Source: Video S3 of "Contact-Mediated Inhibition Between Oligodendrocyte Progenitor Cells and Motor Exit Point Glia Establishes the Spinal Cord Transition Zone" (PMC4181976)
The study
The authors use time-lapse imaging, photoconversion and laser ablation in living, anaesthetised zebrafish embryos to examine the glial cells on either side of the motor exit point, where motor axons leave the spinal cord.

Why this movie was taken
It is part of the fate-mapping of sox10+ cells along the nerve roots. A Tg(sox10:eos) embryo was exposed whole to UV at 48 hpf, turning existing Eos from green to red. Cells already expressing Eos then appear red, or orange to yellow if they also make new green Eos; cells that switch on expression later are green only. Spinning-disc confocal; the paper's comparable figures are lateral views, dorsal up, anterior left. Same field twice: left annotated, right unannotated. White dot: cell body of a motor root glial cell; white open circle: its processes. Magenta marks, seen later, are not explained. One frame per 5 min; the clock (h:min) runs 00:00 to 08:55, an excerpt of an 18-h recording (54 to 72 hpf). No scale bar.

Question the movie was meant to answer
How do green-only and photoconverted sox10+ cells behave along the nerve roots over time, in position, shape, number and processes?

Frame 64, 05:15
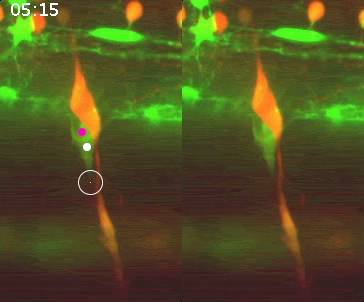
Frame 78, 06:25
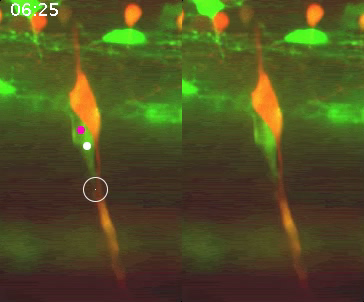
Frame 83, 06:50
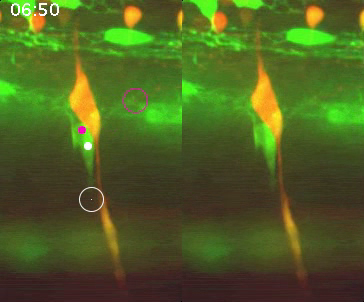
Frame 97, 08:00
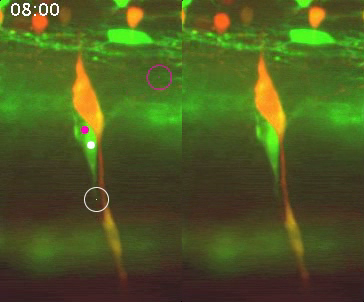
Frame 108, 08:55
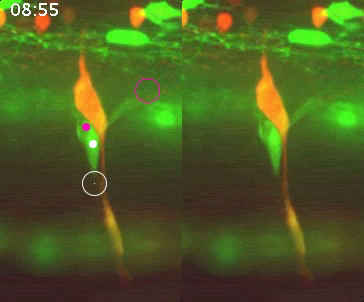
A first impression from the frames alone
A late-expressing process appears to extend back from the root toward or into the cord after the presumed division. Seen: a second open mark starts at the posterior edge of the converted group, moves posterodorsally, retreats almost to the group by about frame 92, and advances again to the edge of view by frame 104. From about frame 98 a faint arc and thread join the group's edge to the mark. The marks suggest that one presumed daughter sends a process centrally while the other probes ventrally along the nerve. Inference: division may yield two root glia with opposite territories, one sampling the central side of the exit point and one the peripheral side. A root glial cell with a long, retractile central process would be a way to monitor cord cells before they reach the exit. The root of the arc is hidden behind the converted cells, so a cord cell could own it.

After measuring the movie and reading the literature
Root glia extend along the dorsal motor branch
In one zebrafish nerve, a thin late-labelled process grows up and back from the motor exit point; it probably follows the dorsal branch of the motor nerve outside the cord rather than returning into the cord, though this movie alone cannot prove that.

What was not tested comes first. This movie has no axon label, no cord-edge label and no depth information, and the base of the process is hidden behind converted cells. Cord entry and ownership by a particular daughter cannot be decided from it.

Motor root glia leave the cord at the motor exit point and divide. On the one nerve shown, a second marked process then climbs posterodorsally over the ventral cord. The mark goes out from frame 82, returns at 91-93 and reaches the image edge by 103-106. In the unannotated panel, a green, essentially unconverted arc is secure in frames 94-108: the segment beside the root rises from about 5 to 24 units, and parallel shifted paths do not follow. The withdrawal is seen in the middle (11.8 to 3.6) and distal (8.0 to 0.2) segments. It is not seen beside the root (5.9 to 4.8) or at the far tip, which is no better than a control path. The middle segment is also positive before the mark first appears.

Running dorsally in side view is not evidence of entering the cord. In Video S4, an olig2 movie, glia that have left the cord and divided send a similar process through the dark space below the cord edge. It is weak at frames 41-60, clear at 61-80 and nearly gone by 84-92. Figure 3A has green-only processes below the cord in the same direction. Together that is 2 of 4 comparable nerves; the other nerve in Video S4 and the other in Figure 3A show none. Tubulin staining in Figure S3B shows a posterodorsal nerve branch here. The authors write that unconverted cells wrapped "both the dorsal and ventral motor root projections" by 72 hpf, citing this movie, and its legend reports thin dynamic processes.

I therefore infer, at about 75%, a root glial process following the dorsal motor branch outside the cord. A cord cell owning the arc is the main rival (12%), helped by the hidden base and the early middle signal. A glial process entering the cord is about 8%: the far end in Video S4 merges with the cord edge, so it is not excluded, but nothing seen shows it. Artefact is about 5%.

The nearest known work is the source paper itself. A review I opened cites mouse boundary cap cells projecting into the ventral cord, the closest precedent for the reader's idea, but in another animal and second-hand. Left as new is one timed withdrawal and regrowth on one nerve. The observation stands, the surveillance interpretation is unsupported, and the behaviour is essentially published.

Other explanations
1. Glial process entering the cord to survey cord cells (reader): ~8%. For: overlies the ventral cord; the far end of the Video S4 process merges with the cord edge. Against: the traceable parts in Video S4 (1 nerve) and Fig 3A (1 nerve) lie below the cord edge. No test of entry could be run. 2. An OPC or other cord cell owns the arc: ~12%. For: base hidden, the arc passes a bright cord cell, the middle segment is positive before the proximal one, and OPC processes can exit here (Video S1; Fig S1). Against: by frames 100-108 signal is strongest beside the root (24.2 proximal, 4.7 distal). 3. Projection, focus or display artefact: ~5%. For: brightness varies between frames, far tip near noise. Against: proximal and middle rise in 94-108 is absent from shifted paths.

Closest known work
PMC4181976 (source, opened): nearest; same movie, dorsal and ventral motor root ensheathment and dynamic processes. Left as new: only the timing of one withdrawal and regrowth on one nerve. PMC7886336 (opened, passages): one MEP progenitor exits per hemisegment and divides 1-4 times; passages returned describe no dorsal process. PMC6190867 (opened, passages): review; cites mouse Krox20+ boundary cap cells projecting into ventral cord, nearest precedent for the central-process idea, but mouse and second-hand. PMC10562931 (opened, passages): MEP glia restrict oligodendrocyte lineage cells; no central process in passages returned.

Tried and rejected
First Video S4 column search fell on dark background; redone in the right band. In that rerun frames 1-36 are contaminated by the drifting nerve and cell body, so absence before frame 37 rests on pictures only, and leftward drift of the nerve means the drop at frame 81 partly depends on the fixed columns; the pictures also show it nearly gone at 84-92. Ridge values before frame 70 of the main movie were discarded because cord cells cross the path. An earlier shortcut, that signal fell everywhere at 91-93, was wrong: proximal and far segments did not fall. Ownership by a particular daughter could not be tested. Lengths stay in pixels (no scale bar).

